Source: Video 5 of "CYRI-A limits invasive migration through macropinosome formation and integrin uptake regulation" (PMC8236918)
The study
The authors examine the protein CYRI-A and its paralogue CYRI-B, a known RAC1-binding protein, in cultured mammalian cells. They ask where the proteins are found and what they do in actin dynamics, macropinocytosis (bulk uptake of fluid through actin-based cups) and integrin trafficking.

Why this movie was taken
It compares actin in cells lacking CYRIs with and without CYRI-A put back. Both clips show live COS-7 cells treated with siRNA against CYRI-A and CYRI-B (double knockdown, DBKD). LifeAct-RFP (magenta) reports filamentous actin. Clip 1: cyan is GFP alone, the control. Clip 2: cyan is P16-GFP-CYRI-A, CYRI-A with GFP inserted inside the protein after proline 16. The clips appear one after the other, each with its label at the top, and show different cells. Airyscan confocal imaging, 9 s per frame, played at 10 frames per second; no clock is printed. Scale bar 10 µm.

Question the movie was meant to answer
Do the number of actin-positive macropinocytic structures, and the time actin stays on them, differ between the two conditions, and if so how?

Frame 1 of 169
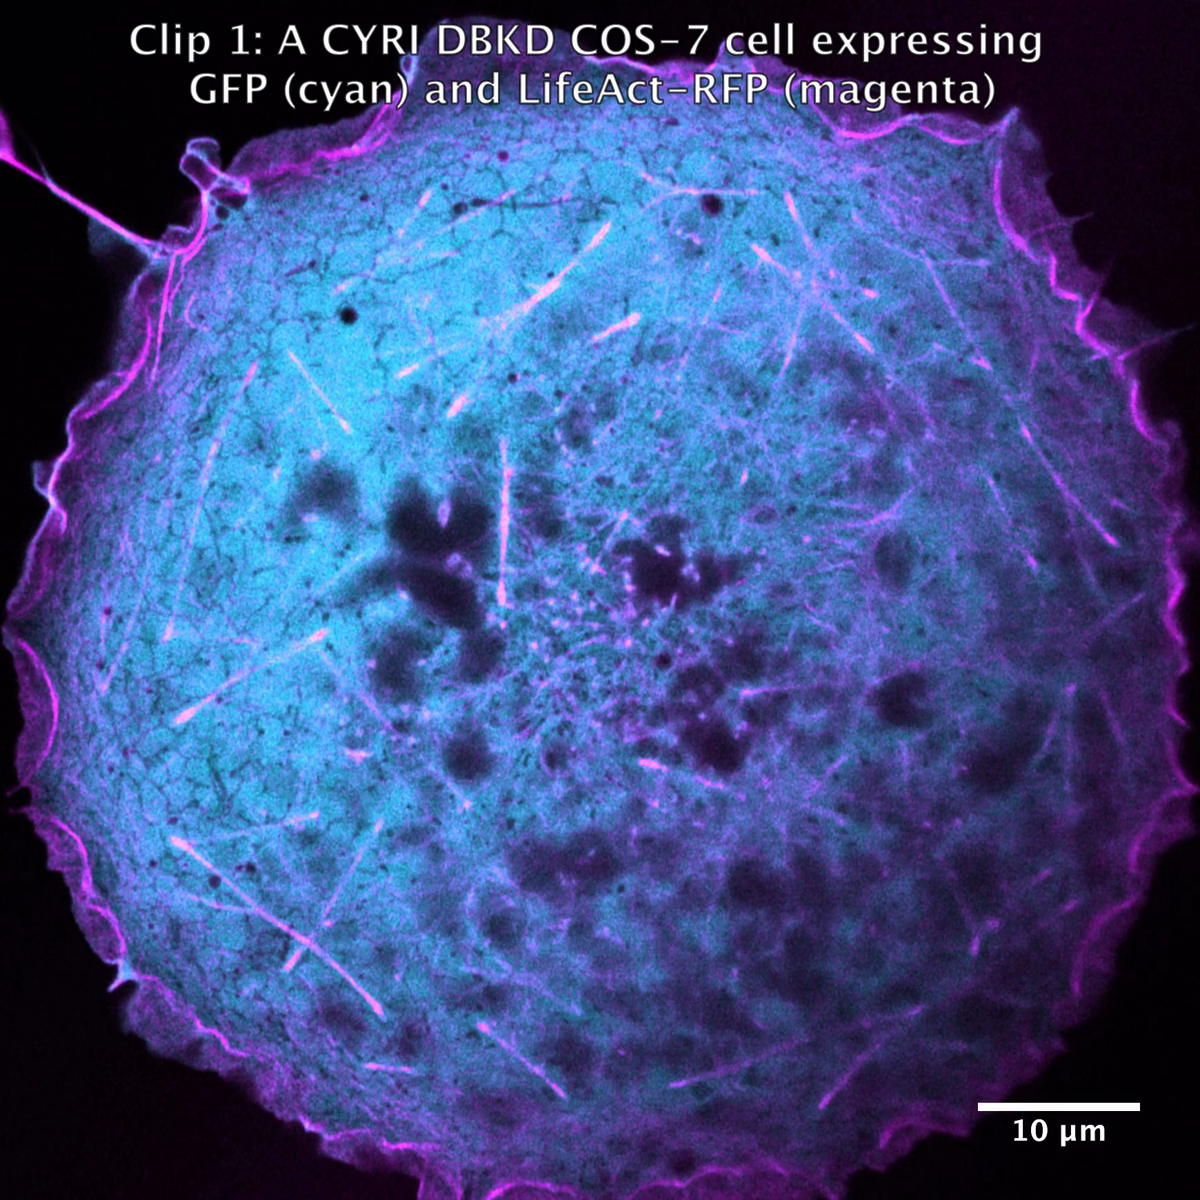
This COS-7 cell has been depleted of both CYRIs and carries only GFP, so it shows how actin behaves without them. At the plasma membrane, active RAC1 recruits the Scar/WAVE complex, which switches on Arp2/3 to build branched actin. That actin pushes out lamellipodia and ruffles, and ruffles can fold into cups that seal as fluid-filled macropinosomes, normally shedding their actin soon afterwards. CYRI-B is known to bind active RAC1 and oppose its signal to Scar/WAVE. The comparison asks whether restoring CYRI-A changes how many actin-coated structures form and how long their actin lasts.

The cell is spread into a disc and protruding on nearly all sides: LifeAct marks a ruffled rim around most of the perimeter, consistent with strong RAC1 activity, though one frame without a control cannot show excess. Straight, mostly short actin bundles, probably stress fibres, cross the interior, and actin puncta cluster centrally. GFP fills the cytosol and is excluded from fine networks and round compartments, probably organelles and vacuoles. At one corner, beside a long actin-rich process, the membrane folds into actin-lined loops, and a curved actin strand lies just inside the nearby edge. These could be ruffles or forming cups; only closure, inward movement and actin loss over time would tell.

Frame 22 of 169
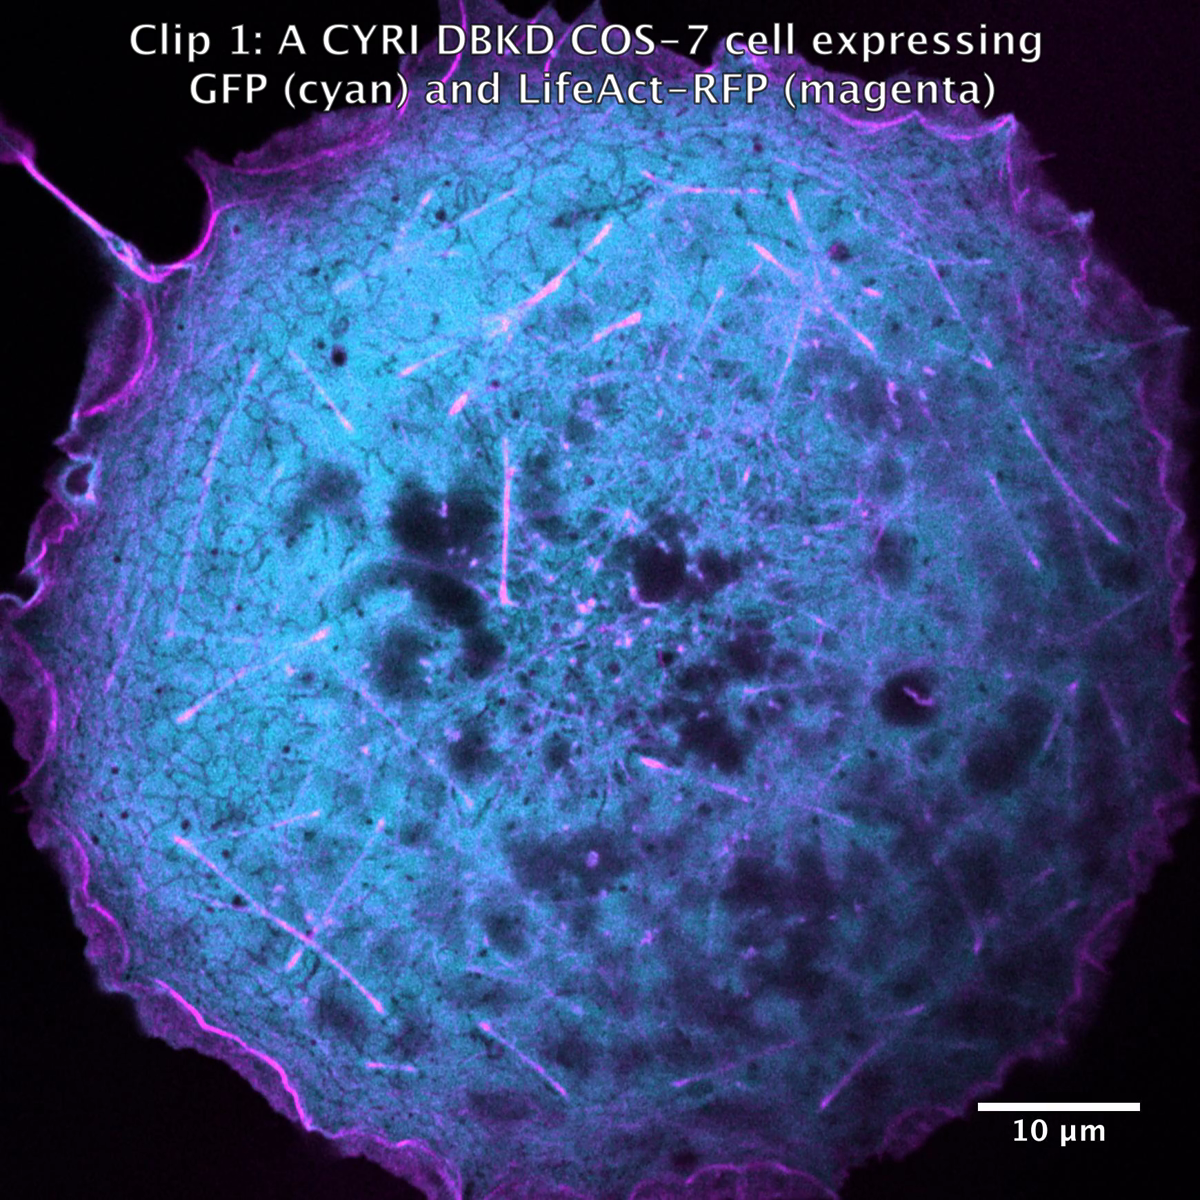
Over about three minutes this CYRI-depleted cell keeps remodelling branched actin at its rim while the interior stress fibres barely move, so protrusion and contractile bundles turn over on very different timescales. The loops beside the long process shrink and vanish within about 90 s, leaving a smooth, actin-rich concave edge, so most of that folded membrane was probably ruffle. One GFP-excluding vesicle, about 0.5 µm across and without an evident LifeAct coat, remains at their base and then moves about 2 µm inward. It could be a small uptake vesicle, but I saw no closure, and similar compartments already lay at that site. Just below the process, the cell spreads a new lamellipodium with a LifeAct-rich arc behind it, probably from fresh RAC1–Scar/WAVE activity.

Farther along the same margin, a membrane fold bulges into a loop, then rounds into a ring about 2 µm across that excludes GFP. This is the best candidate for following an actin coat. It still has LifeAct around it roughly 90–100 s after looking ring-shaped, though more weakly, and has moved inward by less than 1 µm. That could reflect slow actin removal without CYRIs, but a single optical plane cannot show whether it has sealed, and an open cup would also keep its actin.

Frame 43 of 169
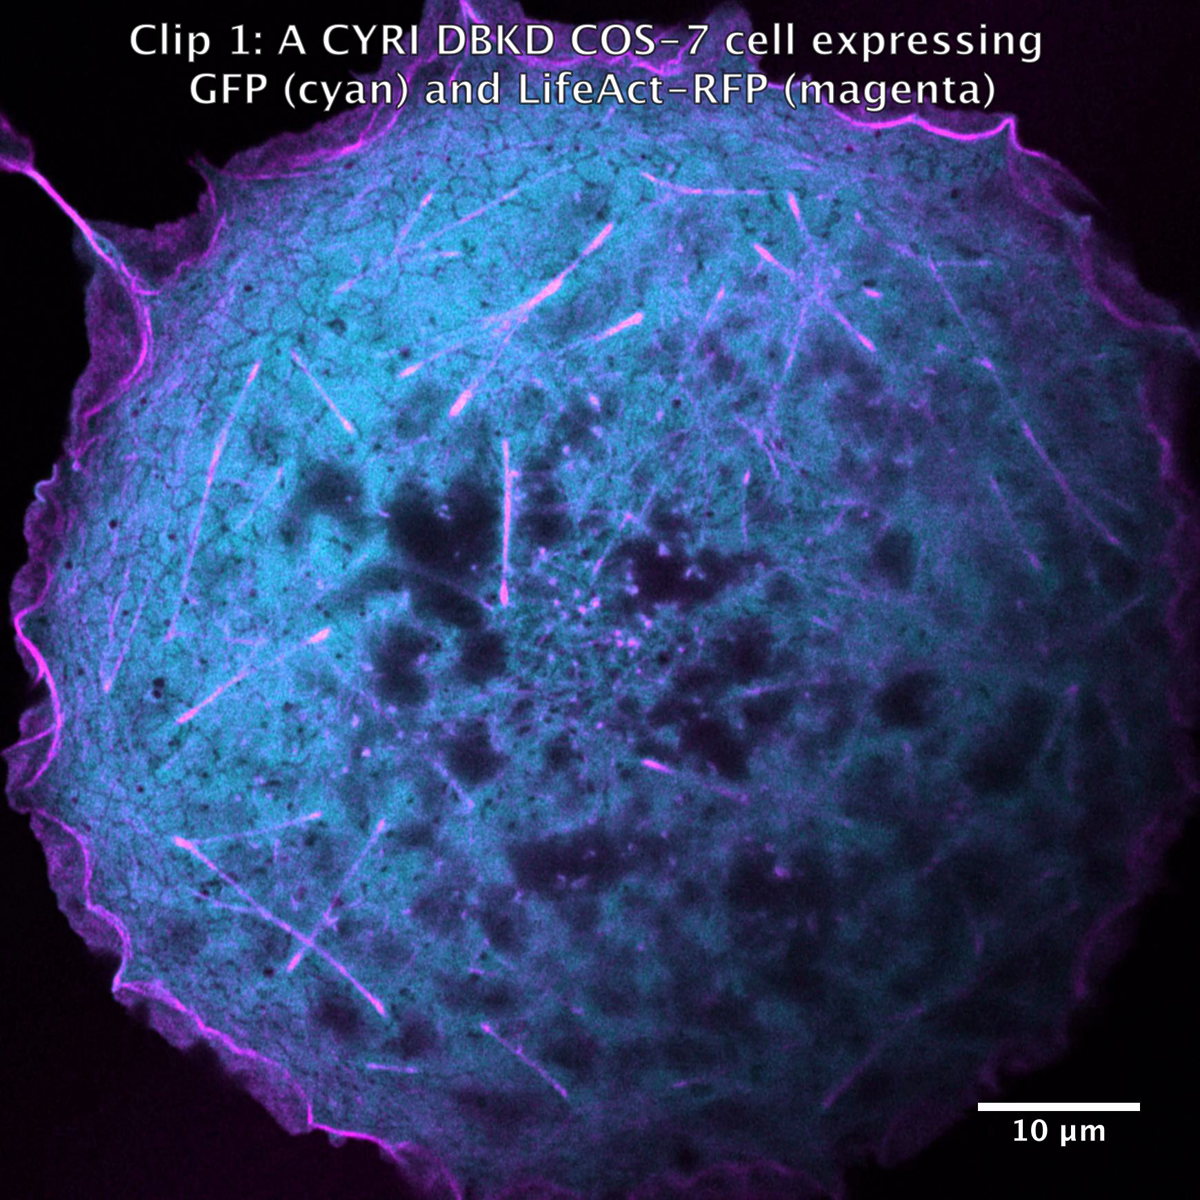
Without CYRIs, this cell keeps building branched actin into broad lamellipodia, but no actin-coated fold at the edge visibly becomes an internalised macropinosome over these three minutes. The best ring candidate disappears almost at once, within one or two 9 s frames. The curved wall on its cytoplasmic side stays behind as a LifeAct line, and no coated vesicle lies just inside. A new lamellipodium then spreads in front of this line, which breaks up and fades over roughly 90 s. The ring was therefore more likely an open cup or ruffle that collapsed than a sealed macropinosome with slow actin removal, although it could have left the optical plane.

Beside the long process, the cell fills the smooth concave edge with a new lamellipodium after roughly 90 s, while the sheet below persists and widens. The LifeAct-rich arc stays behind that sheet, probably marking where protruding actin meets the contractile network. Farther along, the margin folds again and brightens, consistent with renewed RAC1–Scar/WAVE activity.

Small GFP-excluding vesicles drift through the cytoplasm without an obvious LifeAct coat; their origin was not seen, so they may not be macropinosomes.

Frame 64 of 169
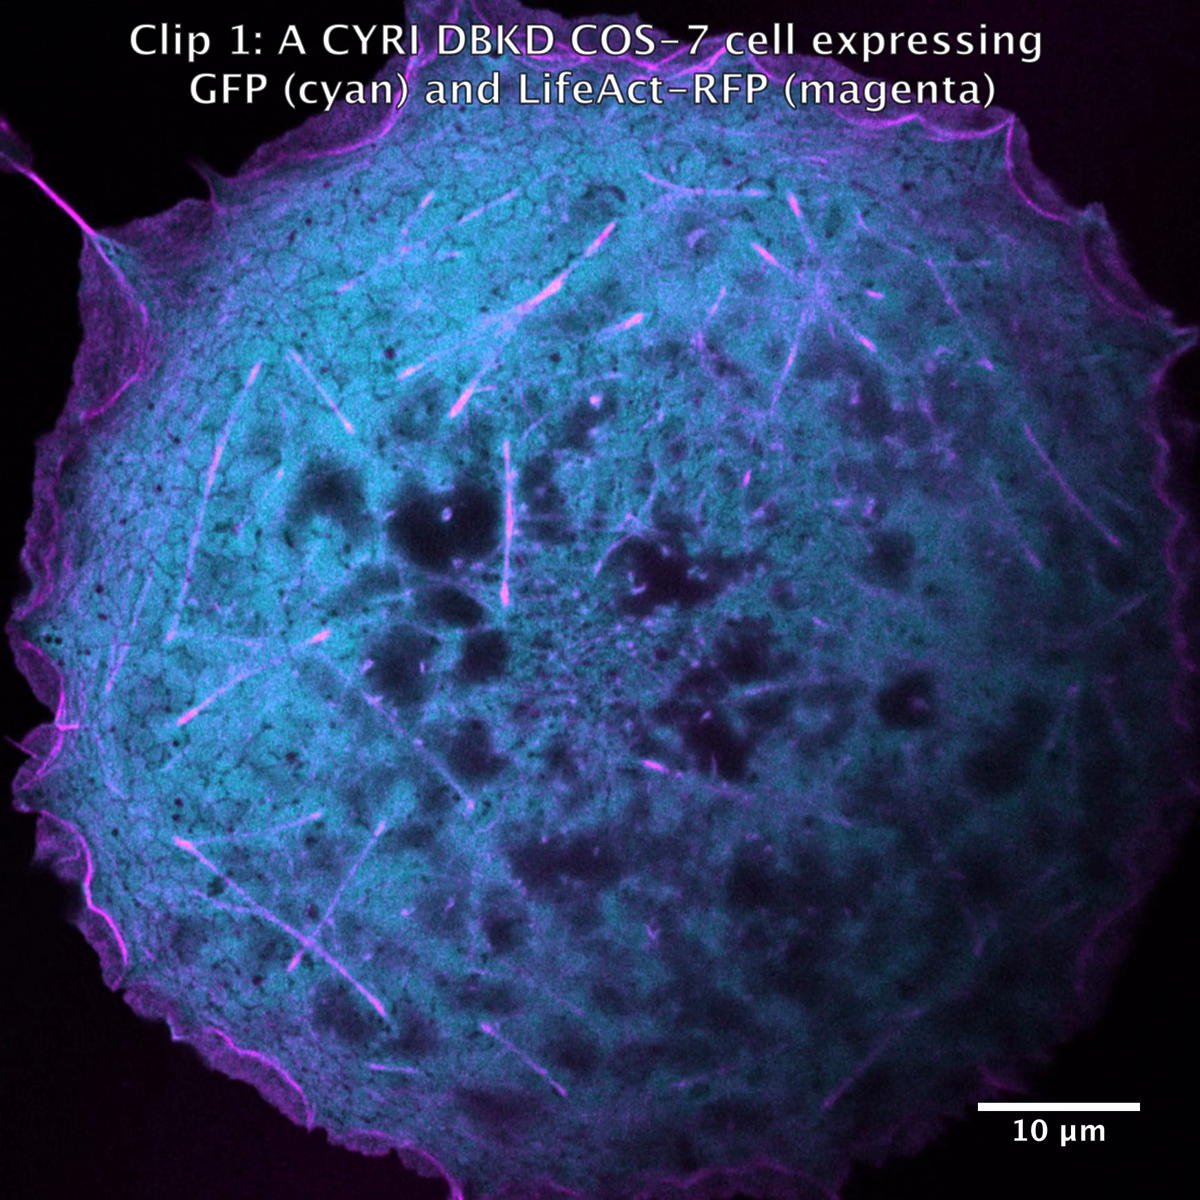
Without CYRIs, the cell keeps cycling branched actin through protruding and folding membrane over another three minutes, but I still cannot follow any LifeAct-coated ring from the edge into the cytoplasm. Next to the earlier ring candidate, a strong ruffle fades and the margin refolds into uneven loops; just above it, the cell pushes out a fresh, ragged lamellipodium. The sheet beside the long process persists while the arc behind it dims and spreads into diffuse strands, suggesting that the arc is dismantled or reorganised without the protrusion collapsing. Similar arcs now lie behind the edge elsewhere, so this remodelling is not confined to one site.

A few small GFP-excluding vesicles appear just inside the refolding margin without an obvious LifeAct coat. They could be uptake vesicles that have already shed actin, but I saw no closure. The central puncta flicker individually while staying nearly as numerous, and most stress fibres stay in place, so the actin deeper inside shows no matching reorganisation.

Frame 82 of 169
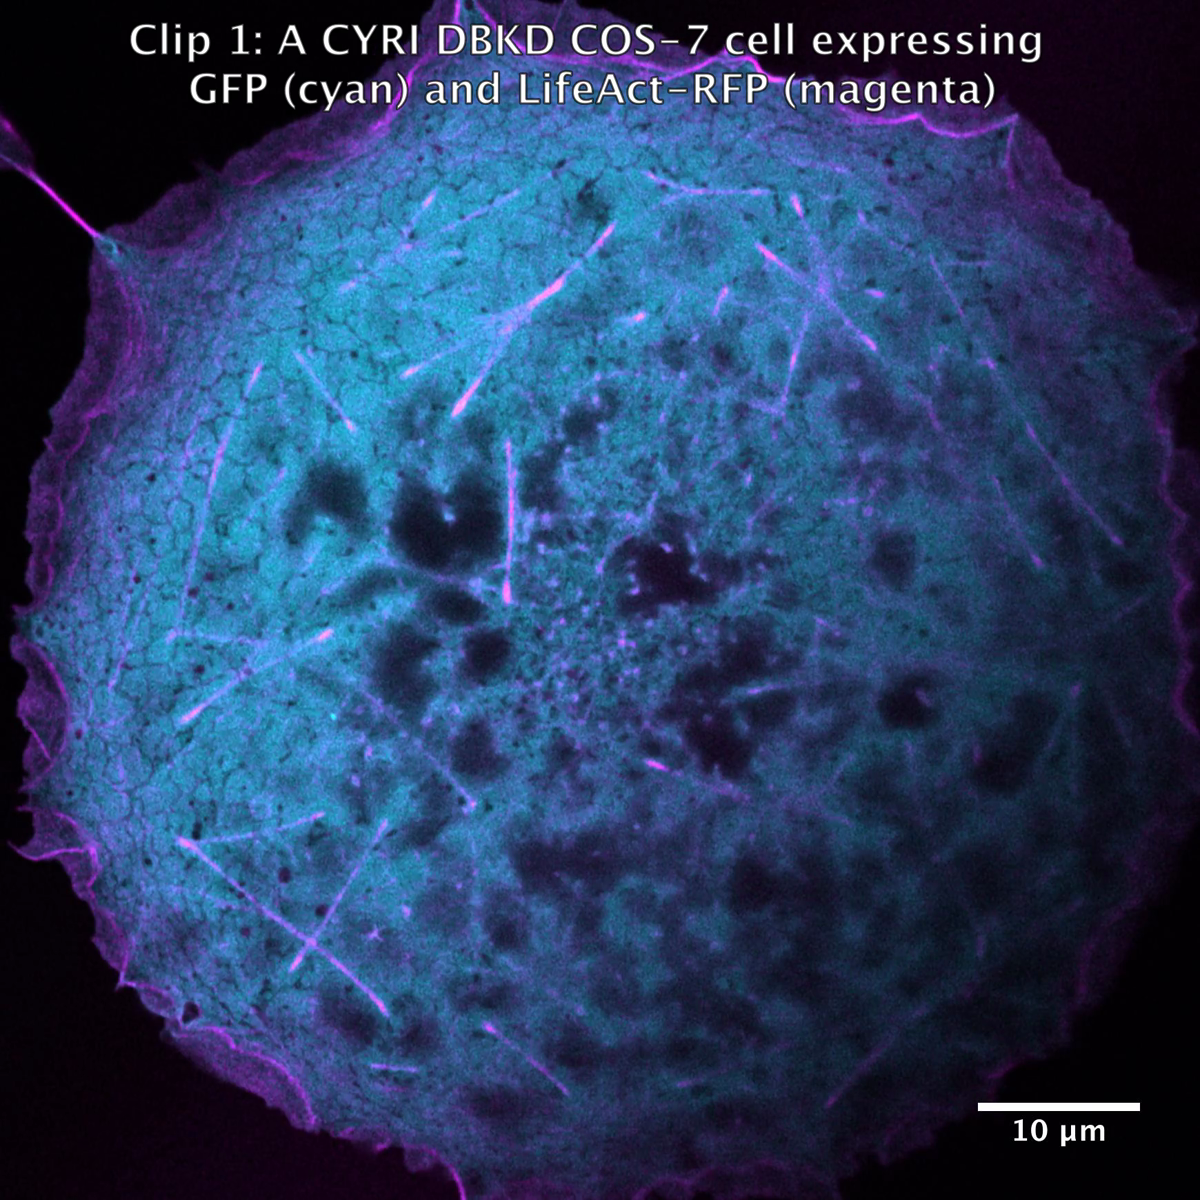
Without CYRIs, the cell still channels branched actin mainly into edge protrusion and folding, and over these 160 s or so I again cannot follow a LifeAct-coated ring inward from the margin. The sheet beside the long process persists while the actin behind it spreads into fine strands, supporting remodelling without collapse. At the refolding margin, the uneven loops reorganise into broader folds, and the strong ruffle below them fades. The uncoated vesicles just inside that margin stay near it for most of the interval, so they neither gain visible actin nor travel inward quickly. A small GFP-excluding pocket with LifeAct beside it now lies just inside the lower margin, but its closure and fate are unknown.

Deeper inside, a small vesicle without a clear actin coat sits beside a larger compartment for under a minute, then disappears, perhaps leaving the focal plane. The central actin puncta persist. Short LifeAct curls change shape within some large GFP-poor areas. I earlier suggested vacuoles, but some may be spaces beneath an arched cell surface, with the curls being actin-filled membrane projections.

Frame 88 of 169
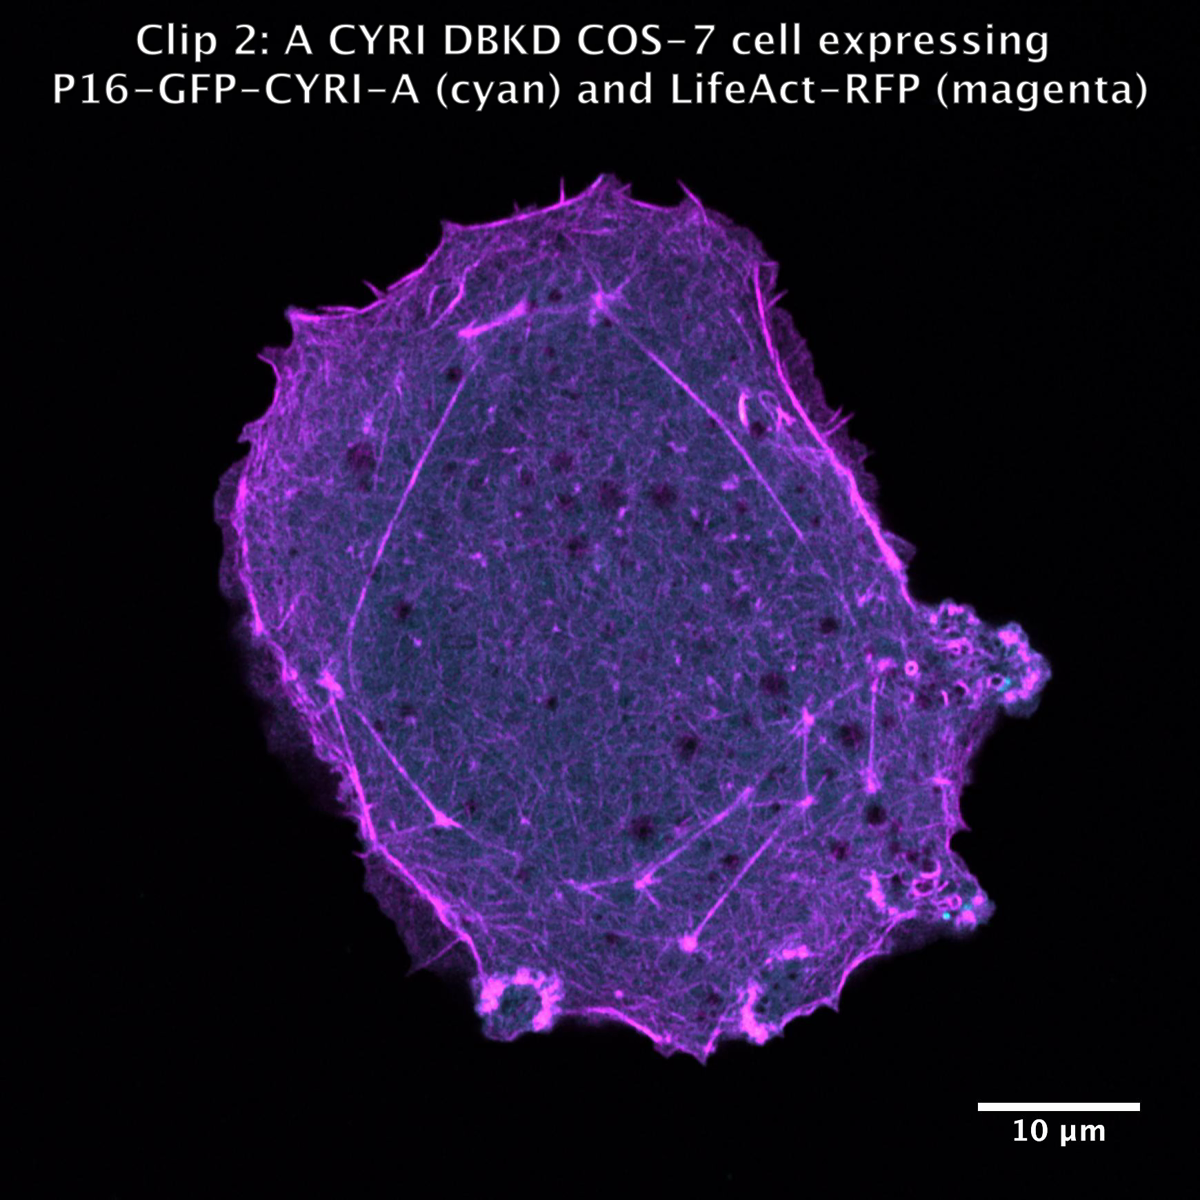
This is a different double-knockdown cell, now carrying CYRI-A, so the contrast with the last frame is between cells, not a change over time. This cell concentrates curved actin structures in two small protrusions on one side, where LifeAct outlines several loops, crescents and a closed-looking ring just under 1 µm across, lying just inside the edge. Probably the membrane is forming cups or small macropinosomes there, but sealing and actin lifetime need following. CYRI-A is mostly faint and diffuse, with a few bright spots at the protrusion tips, where RAC1 could recruit it.

Along the lower margin, two clusters of actin puncta curve around actin-poor patches; these could be podosome-like rosettes or local ruffling rather than uptake. Much of the remaining edge has thick actin bundles, some fronted by thin lamellipodia, so protrusion is not abolished. The dense actin meshwork suggests an optical plane nearer the cortex, so counting structures against the first cell would be premature.

